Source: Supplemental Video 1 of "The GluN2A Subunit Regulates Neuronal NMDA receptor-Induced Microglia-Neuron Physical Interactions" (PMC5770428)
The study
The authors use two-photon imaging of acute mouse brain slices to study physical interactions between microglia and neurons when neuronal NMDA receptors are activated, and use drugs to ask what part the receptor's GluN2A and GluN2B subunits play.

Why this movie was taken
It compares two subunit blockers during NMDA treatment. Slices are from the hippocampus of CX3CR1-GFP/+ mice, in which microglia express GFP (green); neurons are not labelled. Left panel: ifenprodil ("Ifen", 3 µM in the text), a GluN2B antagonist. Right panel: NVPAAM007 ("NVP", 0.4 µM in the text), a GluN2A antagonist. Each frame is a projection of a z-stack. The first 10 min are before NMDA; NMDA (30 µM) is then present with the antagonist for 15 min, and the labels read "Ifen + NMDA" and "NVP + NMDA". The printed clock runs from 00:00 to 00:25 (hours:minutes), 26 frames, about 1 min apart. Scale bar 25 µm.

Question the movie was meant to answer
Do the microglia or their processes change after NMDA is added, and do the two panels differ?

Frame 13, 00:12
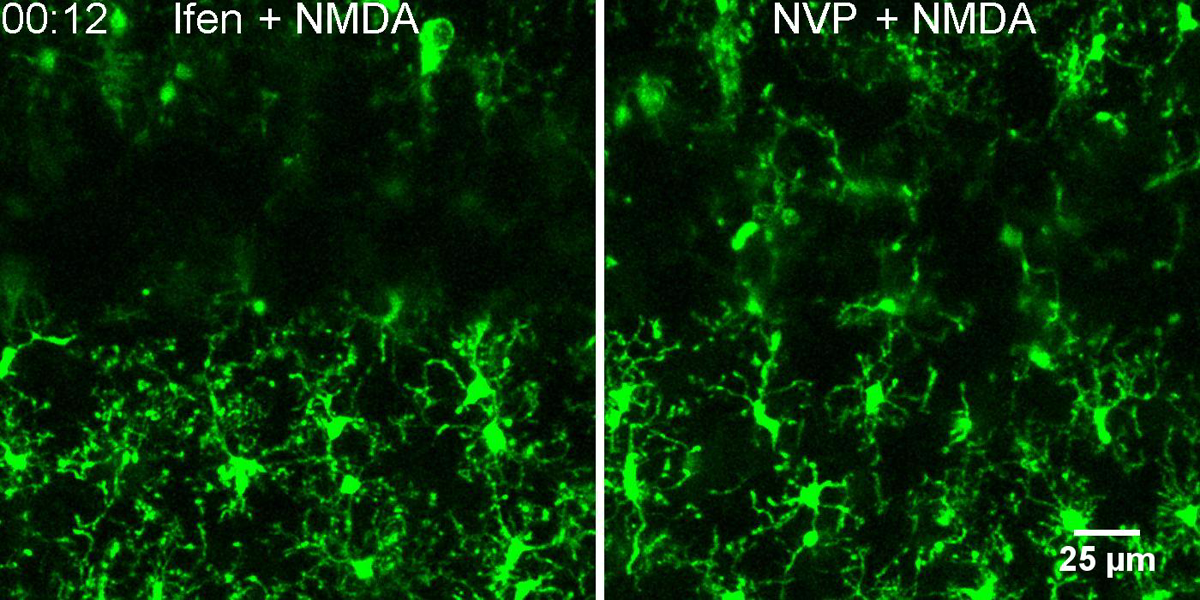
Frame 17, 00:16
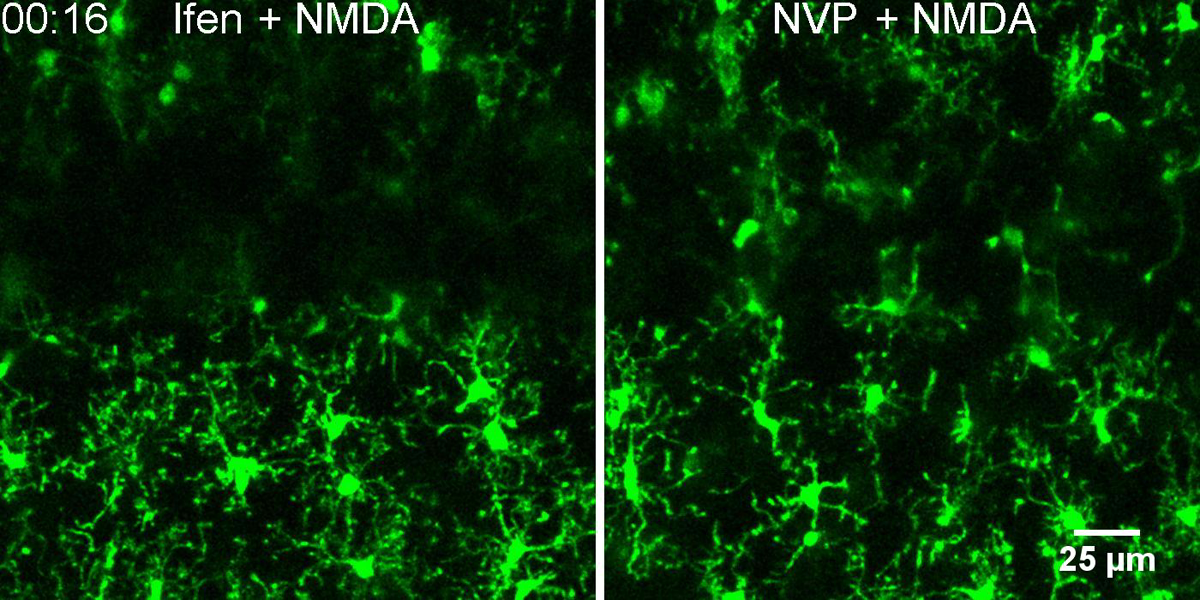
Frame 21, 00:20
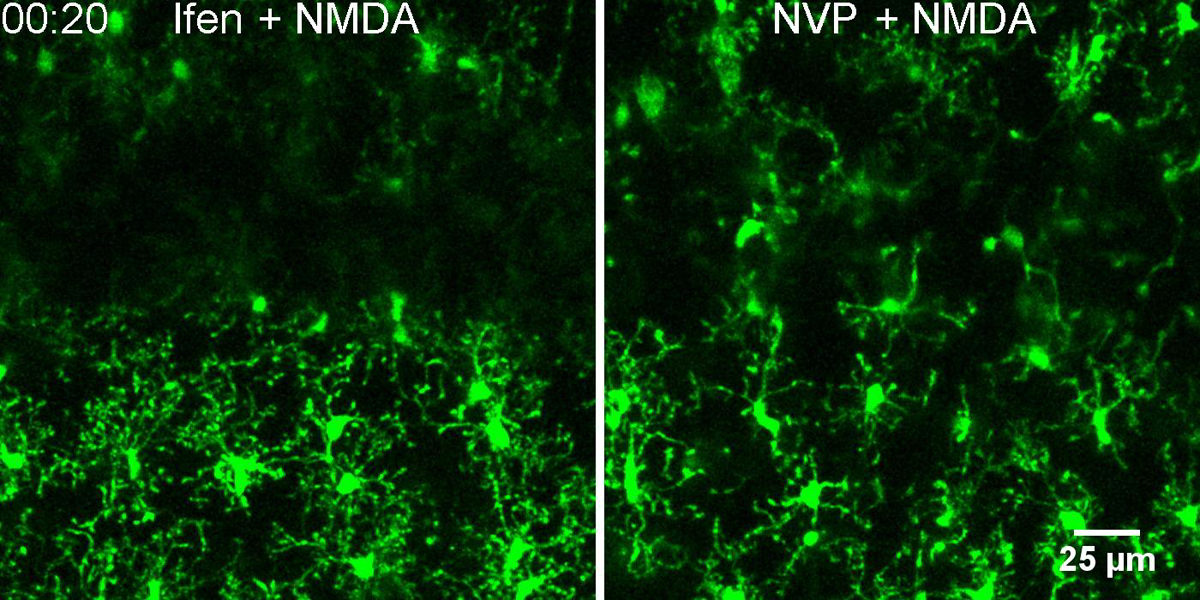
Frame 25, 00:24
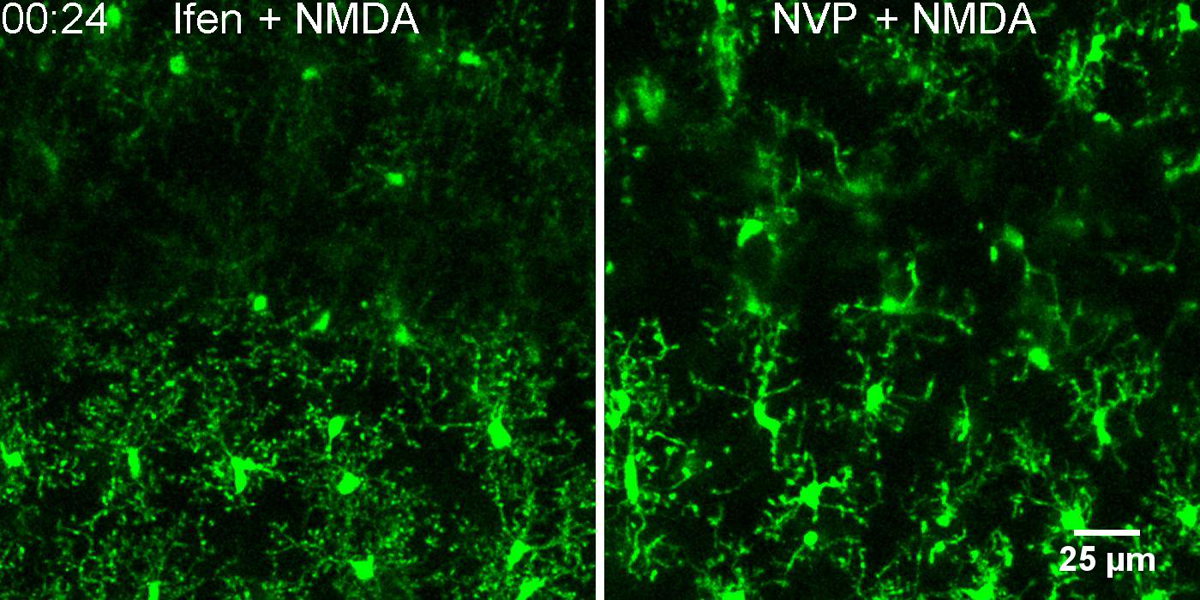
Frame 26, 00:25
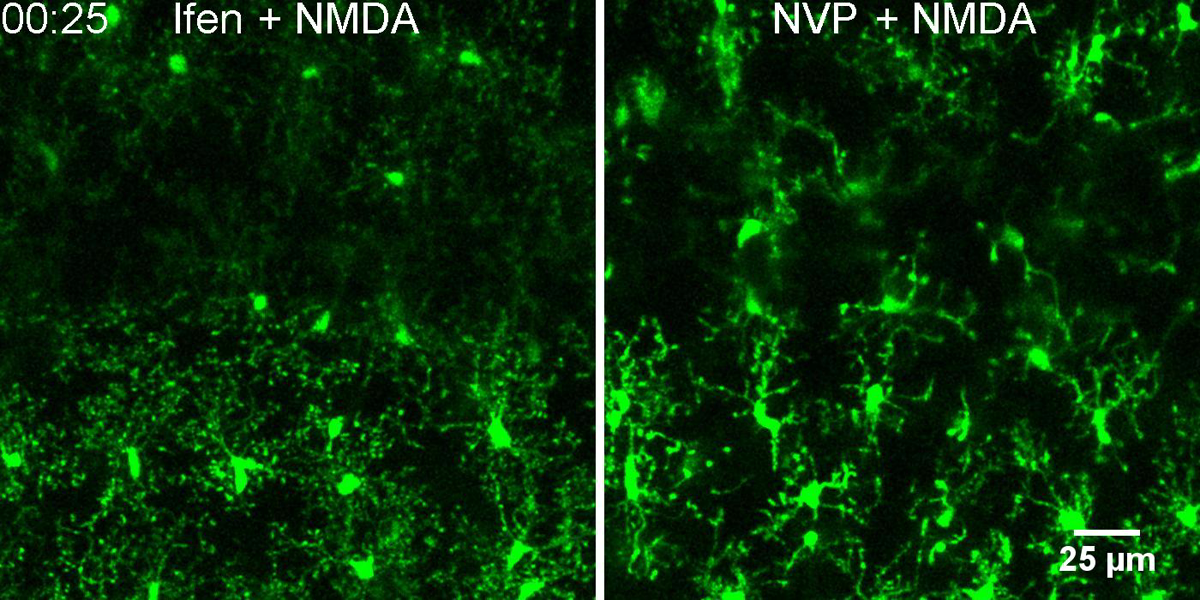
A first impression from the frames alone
A slice-wide microglial response to NMDA occurs under the GluN2B blocker but not under the GluN2A blocker. Seen: from about 00:18 several ifenprodil cells become bushier, then a field of fine puncta fills the slice, while most NVP somata and trunks stay recognisable to 00:25 and only turn over locally. NVP cells still remodel, so they are not simply immobilised. Inference: GluN2A-containing neuronal receptors carry most of the signal to microglia, or one type is better placed to trigger ATP release. Limits: one slice per drug, different starting densities, displacement in the ifenprodil slice, and modest NVP selectivity.

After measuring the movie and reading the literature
One blocker, not the other, stops microglial reaching
When mouse brain slices were treated with NMDA, microglia spread many fine branches in the one slice given the GluN2B blocker ifenprodil but not in the one slice given the GluN2A-preferring blocker NVP-AAM077, which is the main published result of the source paper.

What cannot be tested here comes first. The movie has one slice per drug, no NMDA-alone slice beside them, no depth correction and no current-matched control. It can show a difference between two slices, not its cause.

The difference is real in the pixels. Microglia watch brain tissue with fine branches and send out more when neurons are driven through NMDA receptors. With ifenprodil, small-puncta counts stay near 390 for about eight minutes of NMDA and then reach 785, while objects shrink. My version of the authors' index for the cell-body layer goes from 1.1 to 2.3. In the NVP-AAM077 slice it stays between 0.98 and 1.08, although branches keep turning over.

Three measurements went against the simplest reading. Only 9 of 30 bright blobs in the ifenprodil slice are refound at the end, against 17 of 30 with NVP. About 5 of 17 fading blobs start to fade before most of the puncta appear. And 'slice-wide' is too strong: bright area grows only in the cell-body layer and falls in the zones above and below, though fine puncta rise in all three. The paper's Fig. 4c has a similar layer pattern. I therefore asked whether puncta also rise where tissue stayed put. They do around 7 of 8 blobs that did not fade, and around 0 of 21 such blobs with NVP (neighbourhoods overlap). Displacement affects the size of the effect but is unlikely to create it. NMDA alone gives a similar rise in 3 of 3 movies, with little in dentate gyrus and none at P7.

None of this is new. The paper's title and Fig. 2b report it: index about 2 against 1, 4-6 slices. A Discussion sentence says the reverse for ifenprodil and looks like a slip.

The GluN2A reading is less secure. NVP removes about 60% of NMDA current and ifenprodil, added after it, about 10%. NVP separates the two subunits only 5- to 10-fold, and 0.4 uM exceeds the 0.1 uM cited as discriminating. A 4-minute NMDA pulse gives no cell-body-layer response, so amount of stimulus matters. Convergence events are reduced, not abolished, by NVP. Age and region data fit GluN2A but are correlative. My inference is that subunit identity and total current are about equally likely.

Verdict: observation confirmed, cause open, already the source paper's headline; low interest.

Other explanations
1. Total current below threshold, not subunit identity (about 0.5). For: NVP removes about 60% of NMDA current, ifenprodil added afterwards about 10% (n = 3); NVP's GluN2A/GluN2B affinity ratio is only about 5-fold to 10-fold, with 0.1 uM cited as discriminating, against 0.4 uM used; 4 min NMDA gives no cell-body-layer response (Fig. 4d), so stimulus amount matters. Against: absence in P7 and dentate gyrus fits low GluN2A, though correlative.
2. Axial displacement makes the ifenprodil puncta (about 0.1 as main cause). For: blobs fade, some before the puncta rise. Against: puncta rise around 7 of 8 blobs that did not fade; an NMDA-alone slice with 17 of 22 blobs refound also rises. NMDA-alone CA1 also loses blobs (9 of 36 refound), so displacement may accompany the response; swelling was not measured.
3. Slice or region difference, or an unresponsive NVP slice (about 0.1). For: n = 1 each, different density. Against: pooled figure.
4. NVP freezes microglia (under 0.05). Against: turnover continues; the authors state no change in basal motility, data not shown.

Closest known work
PMC5770428 (opened; the source): identical result, titled and plotted; nothing is left as new in the observation. PMC5237828 (opened, passages): glutamate-induced convergence is blocked by AP5; no subunit test in the passages seen. PMC3384000 and PMC5084684 (opened, passages): limited NVP-AAM077 selectivity; no microglia. PMC4881984 (opened, passages): NMDA and phagocytosis over hours; different. The earlier extension papers (source refs 17, 18, 26) were not found in searches and are known only through the source.

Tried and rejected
Noise, gain and in-plane drift as the source of puncta: rejected. Displacement as sole source: 7 of 8 non-fading blobs still gain puncta. Dark-zone signal as an NVP response: it rose 14.1 to 18.8, but a mask from late frames gives the mirror image (19.5 to 13.9), so it reflects turnover; the same bias inflates the dark-zone rises elsewhere, though a mask from frames 6-10 still gives 13.1 to 21.0 for ifenprodil. A late NVP response: lower-zone index only 0.94 to 1.02; not claimed.

